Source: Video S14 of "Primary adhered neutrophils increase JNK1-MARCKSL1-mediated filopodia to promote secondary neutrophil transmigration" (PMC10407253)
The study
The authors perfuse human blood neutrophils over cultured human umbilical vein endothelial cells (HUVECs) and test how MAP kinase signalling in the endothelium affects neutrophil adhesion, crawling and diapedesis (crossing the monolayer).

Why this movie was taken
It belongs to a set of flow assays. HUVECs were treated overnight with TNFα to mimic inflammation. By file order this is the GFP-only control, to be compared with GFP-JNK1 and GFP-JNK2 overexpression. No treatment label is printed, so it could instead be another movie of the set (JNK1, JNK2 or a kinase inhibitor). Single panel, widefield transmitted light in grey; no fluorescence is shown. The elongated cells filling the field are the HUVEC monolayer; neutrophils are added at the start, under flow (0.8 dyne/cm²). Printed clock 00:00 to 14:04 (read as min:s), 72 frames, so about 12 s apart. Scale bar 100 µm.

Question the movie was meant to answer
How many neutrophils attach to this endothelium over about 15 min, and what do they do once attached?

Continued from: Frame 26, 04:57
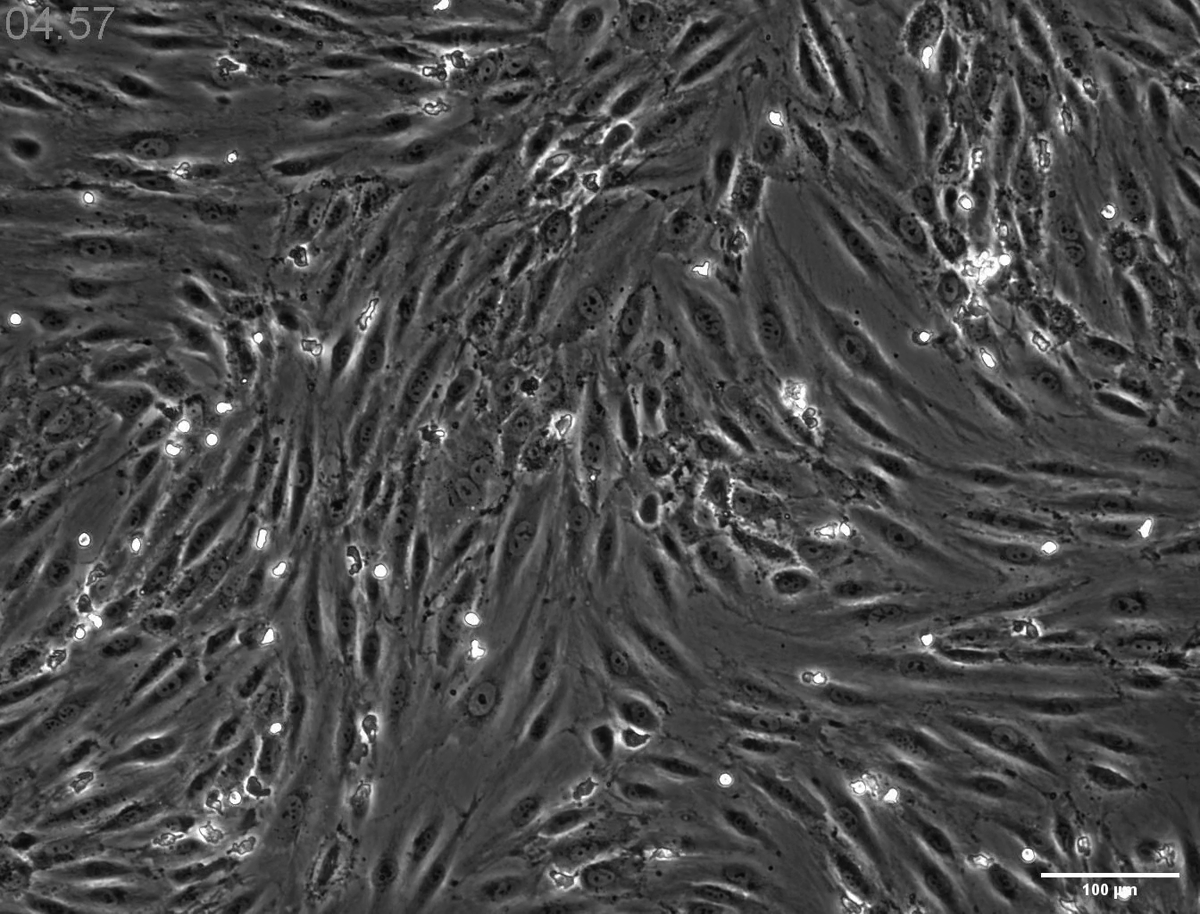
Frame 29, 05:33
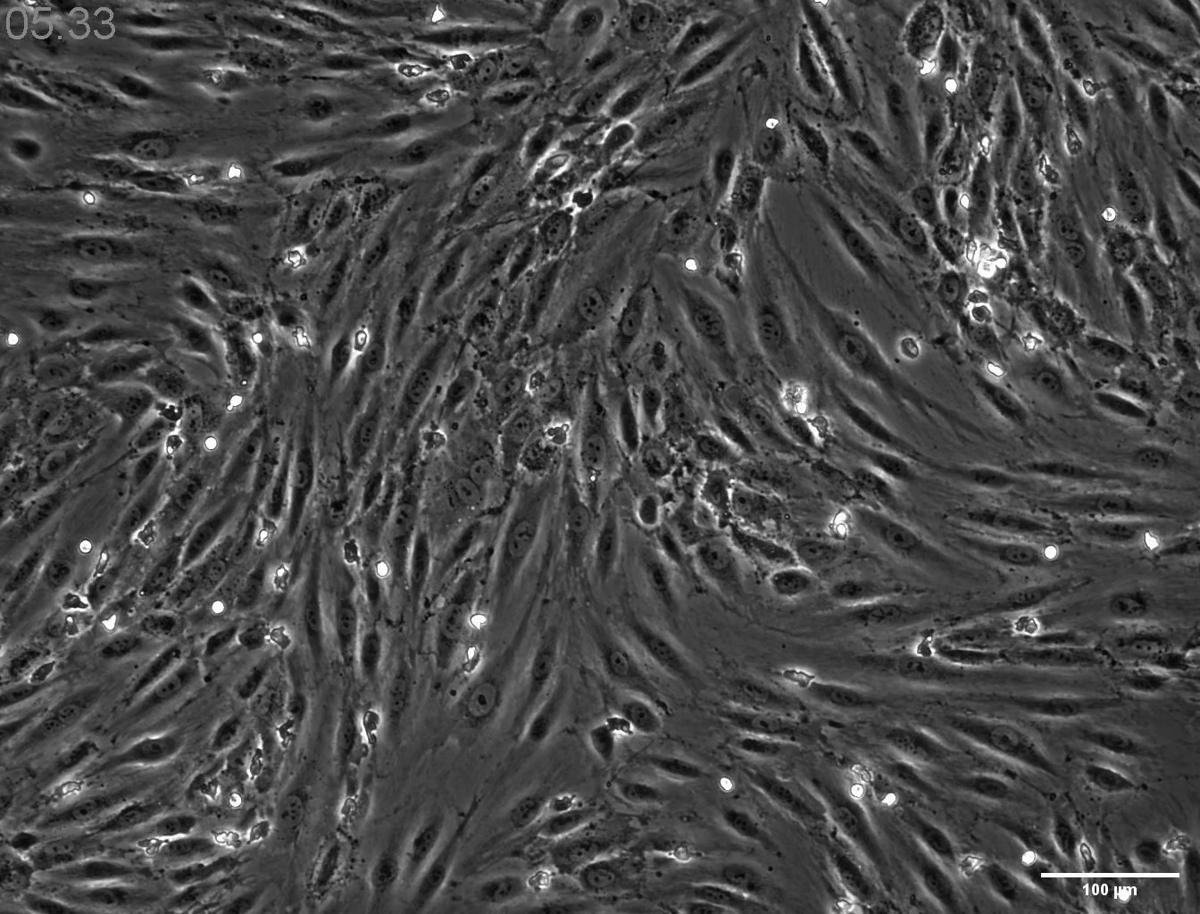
The endothelium is now receiving few neutrophils, and most of the change is in cells already held. At the left of the sheet, a compact bright neutrophil becomes broad, grey and lobed within 12 s, then shifts little. Others turn dark by 05:21 beside the blebbing endothelial cells near the top and at the lower right, adding candidate crossings. Probably actin drives a spreading front through a gap, with the cell body following.

One case urges caution: at the centre-right, a bright neutrophil opens into a grey ring roughly 15 µm wide by 05:09 and stays so, over the broad body of a HUVEC. It could be spreading on top or crossing transcellularly, so darkening alone does not prove diapedesis.

An elongated neutrophil advances about 18 µm in successive steps alongside elongated HUVECs while shortening, which suggests crawling with rear retraction. Several others stay round and bright, so commitment is uneven. At least one newcomer lands by 05:33, so capture continues slowly.

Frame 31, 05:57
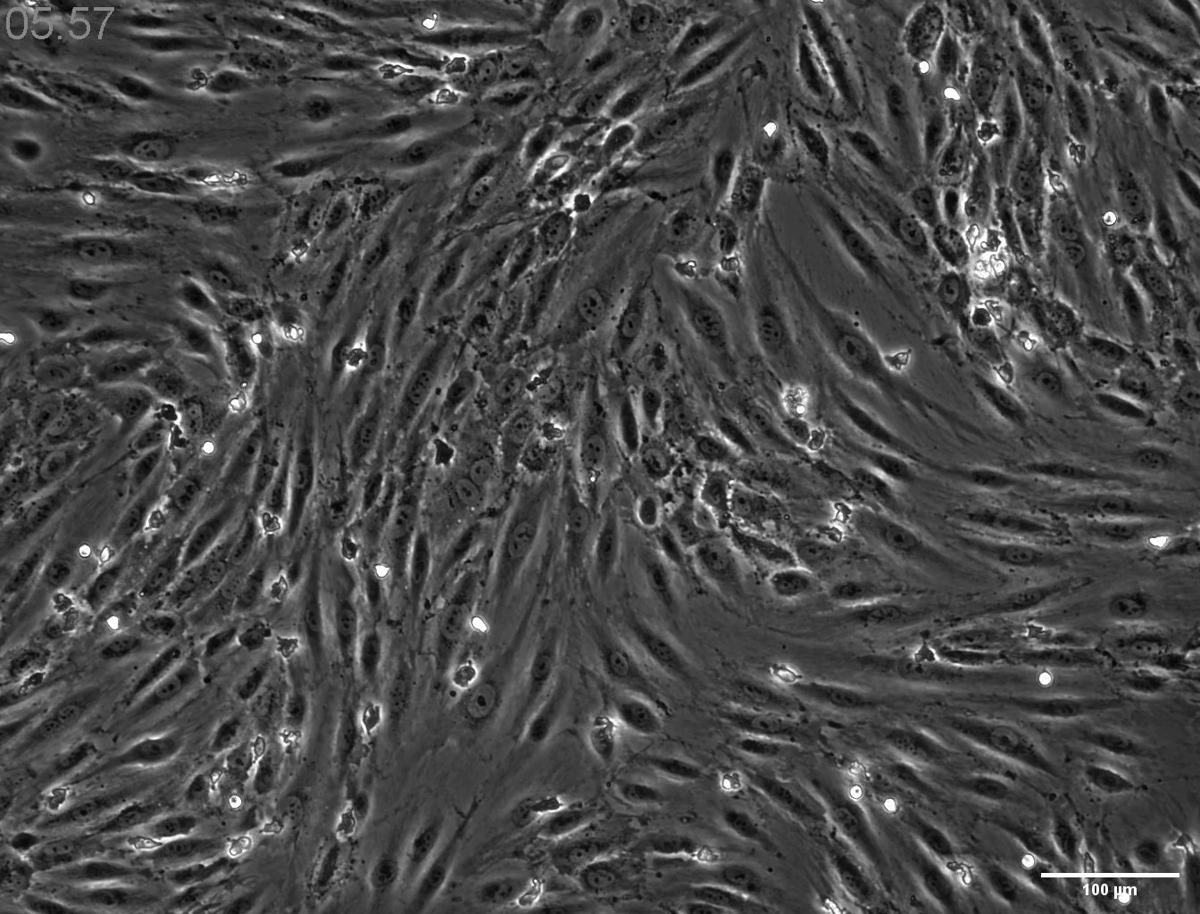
The attached neutrophils are still changing from compact to flattened, and candidate crossings outnumber new arrivals. Near the upper centre, one neutrophil stays round and bright until 05:45, then is grey and lobed 12 s later; another at the lower centre does the same, so arrested cells can wait minutes and then change shape within seconds. Left of centre, an elongated neutrophil dims by 05:45 and is dark and lobed by 05:57. Close by, an already grey one becomes solid dark and loses most of its bright rim while shifting about 12 µm, probably a cell completing entry beneath the endothelium and still crawling.

The ring-shaped neutrophil at the centre-right contracts into a small wedge and moves about 10 µm. That favours reversible spreading on top over transcellular crossing. At the lower centre a dark cell turns paler and outlined, so darkness is not always a one-way sign of diapedesis.

Round cells still lose their grip. One at the lower left disappears by 05:45, leaving no dark body. At the right, another leaves its site after 05:45, and by 05:57 a similar round cell sits about 90 µm directly downstream. This is probably the same neutrophil released and caught again, though a new arrival is possible.

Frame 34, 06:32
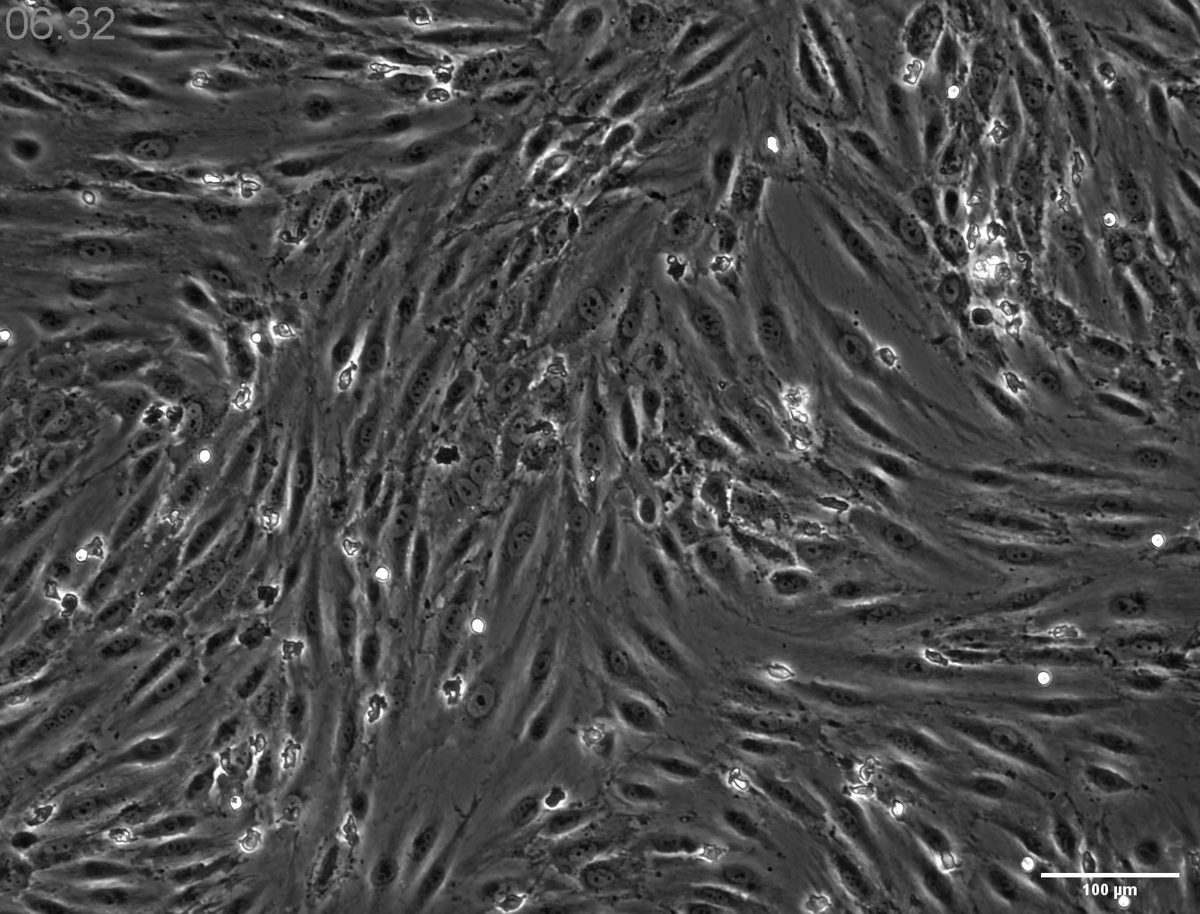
The attached neutrophils are switching between flattened and thicker states, so the traffic is not simply one-way into diapedesis. Several grey, lobed neutrophils darken: one at the upper centre and one at the lower centre by 06:20, while another at the lower left darkens progressively until 06:32. Others do the reverse. At the left and upper right, and at the lower right, dark neutrophils become pale and bright-edged, the left one moving about 15 µm. They may have been probing the sheet and withdrawing, or only spreading and retracting on top. Earlier candidate crossings therefore probably overstate completed diapedesis.

The solid dark neutrophil left of centre stays dark and nearly in place, without regaining a bright rim, so it remains a stronger candidate.

Commitment is still uneven: two bright neutrophils spread into grey, lobed cells, whereas several pear-shaped ones round up while staying attached. Those have probably lost polarity without losing adhesion. One bright neutrophil at the lower left is gone by 06:08, leaving no dark body, probably detached. No new capture is evident.

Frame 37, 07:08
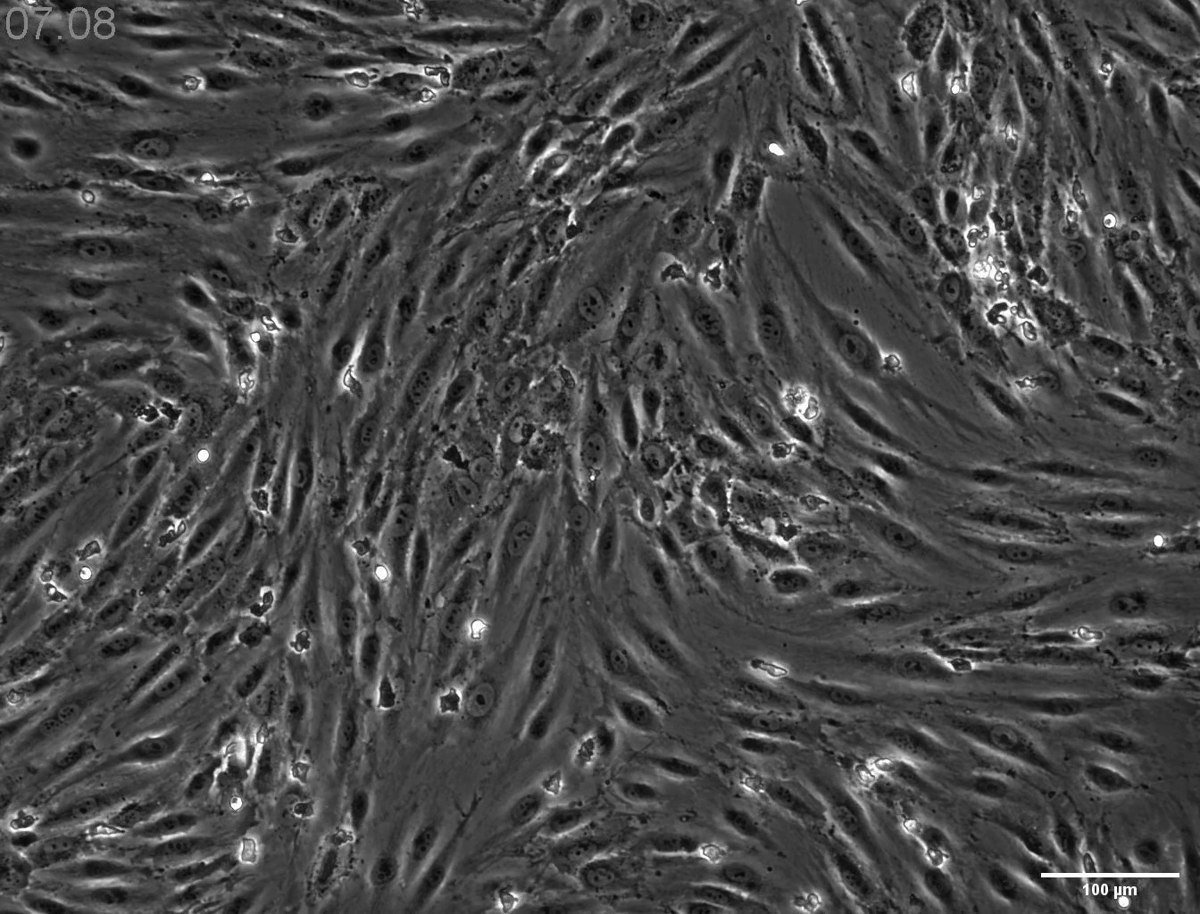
The attached neutrophils are mostly crawling and changing thickness, while the remaining round ones are slowly being lost. Near the lower right, one neutrophil advances about 17 µm along a HUVEC border in even steps, a fast but plausible crawl, while turning dark, then pale and bright-edged, then darker again. Switching within about 12 s is too quick for repeated full crossings; it probably reflects flattening, or a front that probes the junction and withdraws. Nearby elongated neutrophils move in opposite directions along similarly oriented HUVECs, so their own motility, perhaps guided by the endothelial surface, rather than drag alone is driving them.

At the lower centre, the dark neutrophil becomes pale and bright-edged, weakening it as a crossing candidate, whereas two others left of it darken by 06:56 and stay dark. The solid dark neutrophil left of centre remains dark while reshaping, so it is alive and still the best candidate.

Two round neutrophils at the lower right are gone by 07:08 without dark bodies. One, probably the cell that had moved 90 µm earlier, first slips about 13 µm downstream by 06:56, so its hold fails in stages before the flow carries it off. The other leaves without warning. Neither had spread, which probably left them weakly anchored.

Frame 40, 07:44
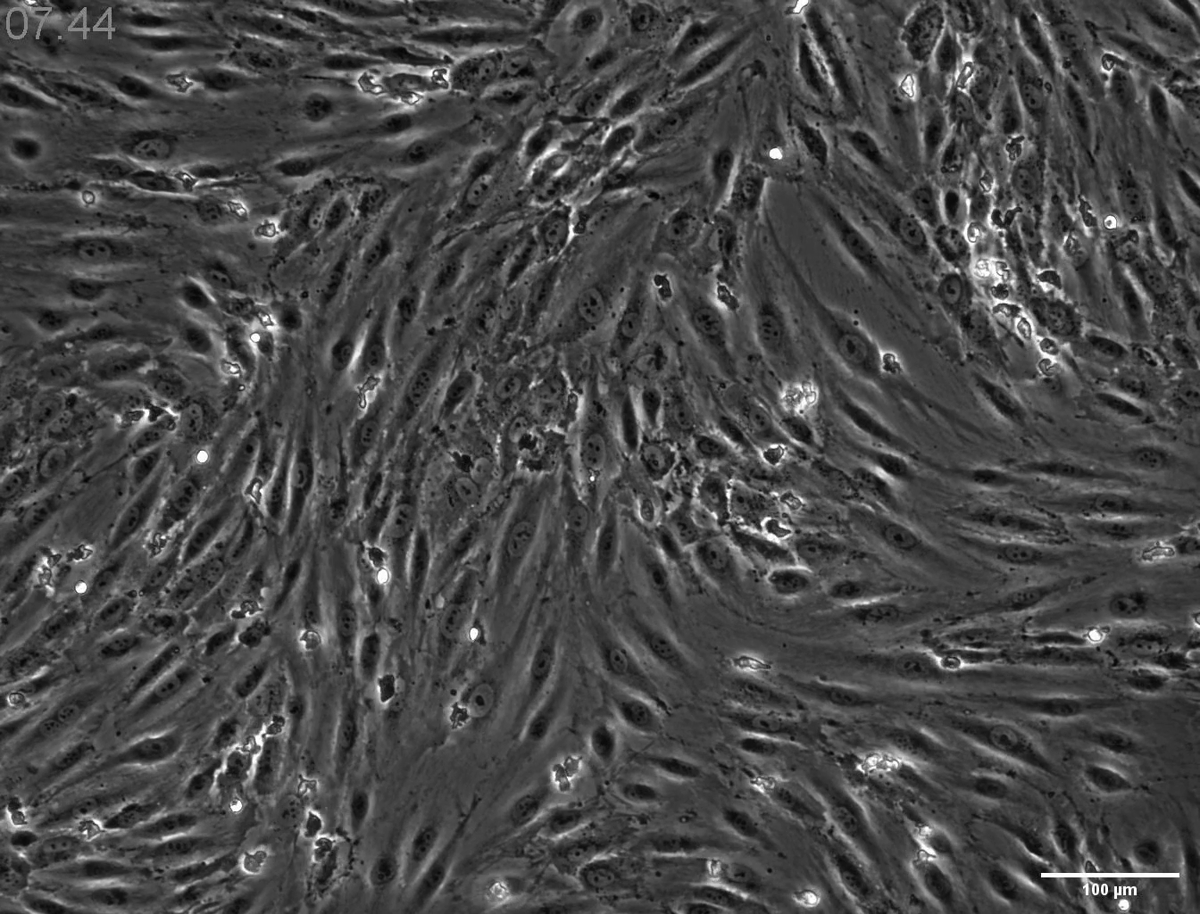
The attached neutrophils are mainly crawling and reshaping, with capture nearly over: a short streak at 07:20 shows one cell passing near the wall, but no clear landing follows. One elongated neutrophil right of the lower centre advances about 13 µm in even steps across the flow axis marked by that streak, so its own actin-driven motility, not drag, must be moving it.

At the lower centre, two neutrophils about 35 µm apart draw together and touch by 07:32. Chemoattractant signalling between them is possible, but so is a chance meeting along the HUVEC borders. The darker one turns pale and bright-edged as it moves, as do dark neutrophils at the upper left and left of the lower centre, weakening them as crossing candidates. One at the upper centre darkens by 07:32 and stays dark; the solid dark cell left of centre also persists.

At the right edge, a round neutrophil flattens within 12 s while others stay round, so commitment remains uneven.

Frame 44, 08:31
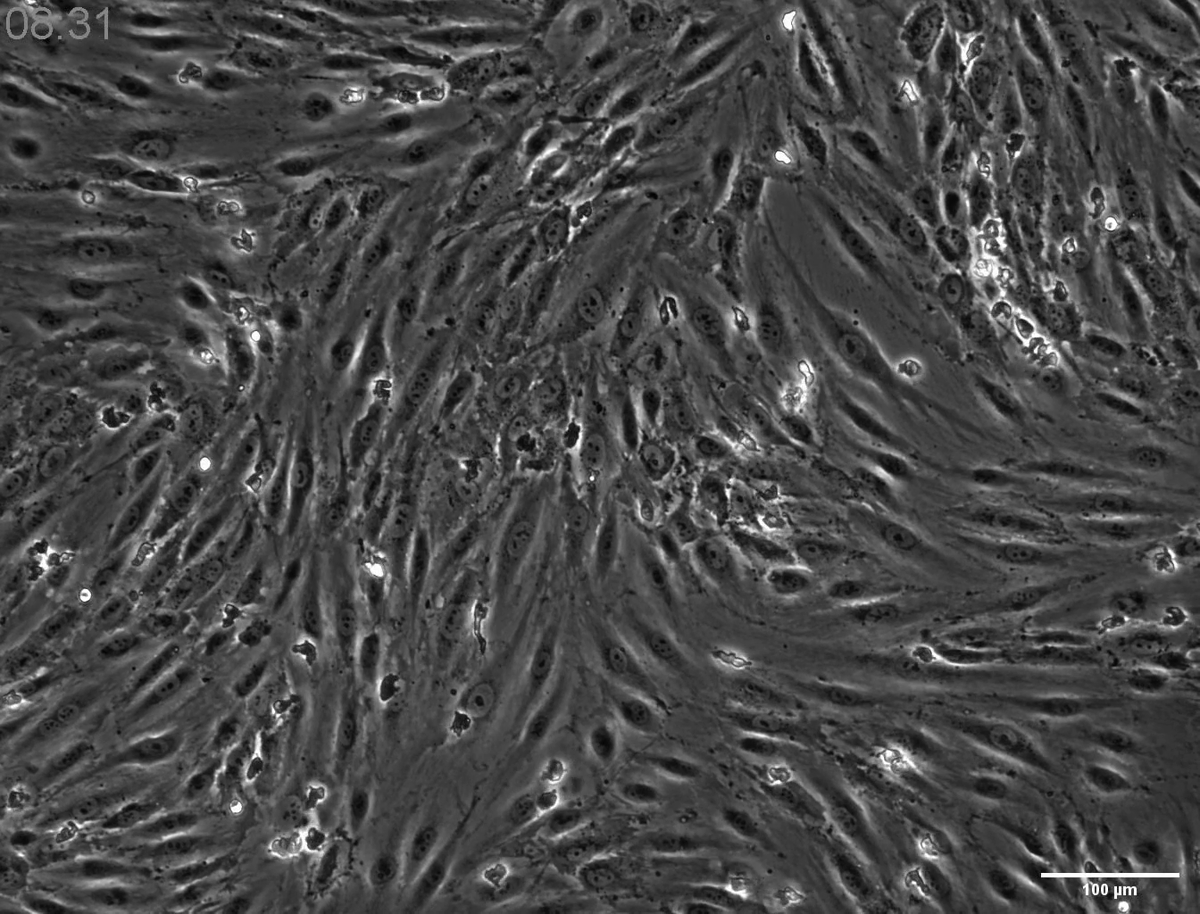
The attached neutrophils are still crawling and reshaping, with no clear new landing, and one now shows the steps of entry well. Near the right edge, a neutrophil has a small dark lobe beside its compact bright body by 07:56, extends that lobe along the HUVEC border by 08:07, and keeps only a bright bead at 08:19. The bead is gone by 08:31, leaving a flat, outlined cell. A leading lobe that grows as the bright body shrinks fits a front entering at a junction and drawing the body after it, but spreading on top is not excluded.

Right of centre, a dark, lobed neutrophil advances about 13 µm in even steps over a broad HUVEC, becoming rounder and bright-rimmed, so it is probably on the upper surface. Near it, a neutrophil stretches out of the bright granular body, perhaps climbing off debris. At the upper right, several neutrophils line up in single file, possibly following a shared adhesive border.

At the lower centre, the touching pair now shows two distinct bodies, which argues for brief contact rather than stable clustering. A few round neutrophils remain unspread.

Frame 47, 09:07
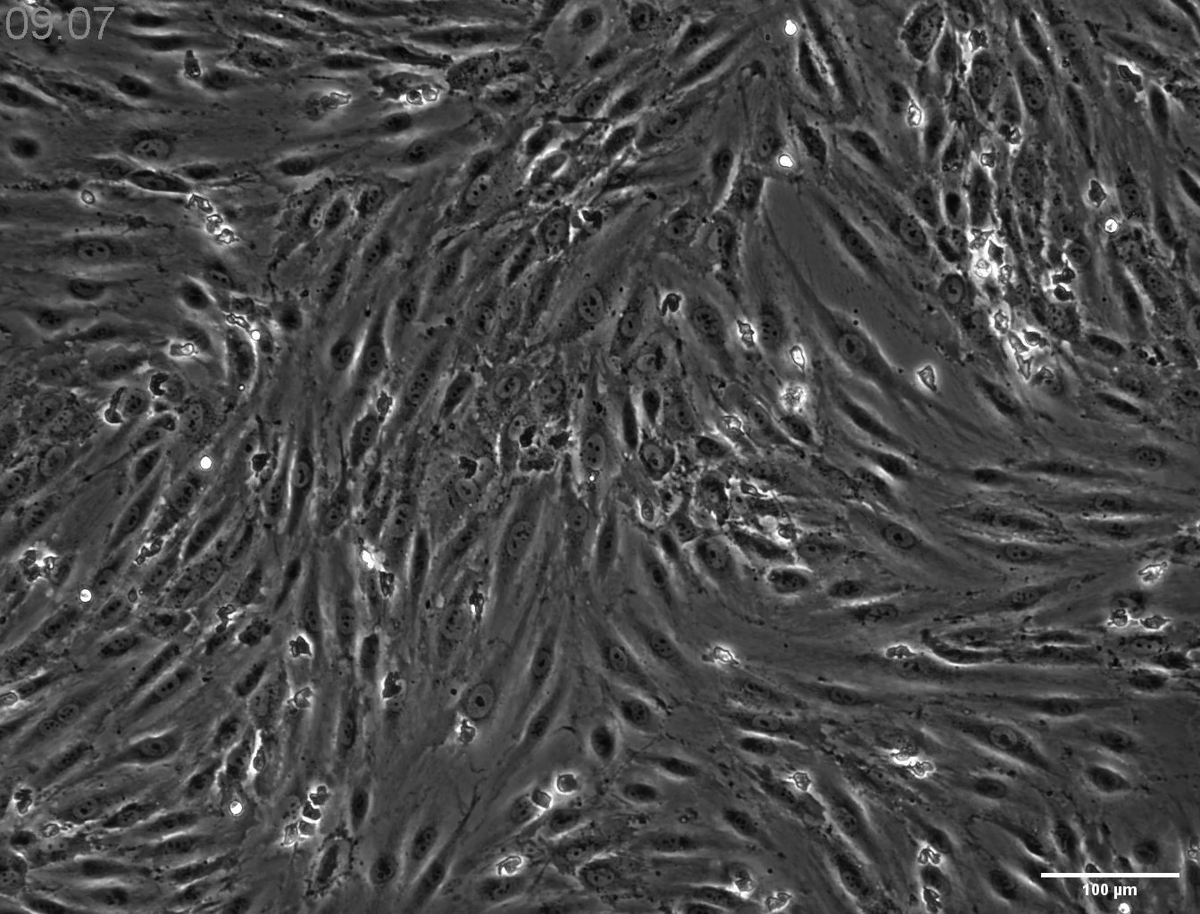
The attached neutrophils are still crawling on the endothelium, and several are gathering rather than dispersing, with no clear new capture. At the upper left, three spaced neutrophils close into a file, shortening their span from about 60 to 35 µm; near the right edge, two approach each other from about 45 to 25 µm. A shared HUVEC border could channel them, or neutrophil-derived attractants such as LTB4 may contribute, but the movie cannot tell which.

The neutrophil on the broad HUVEC advances another 15 µm and becomes wedge-shaped, so its motility persists. Another moves about 17 µm off the tip of a HUVEC in even steps. The cell stretching from the granular body has separated and become compact, supporting escape from debris.

Dark neutrophils at the right edge regain bright edges, weakening candidate crossings there, whereas one at the upper left darkens and those near the centre stay dark. A few round neutrophils remain immobile, probably never activated to spread.

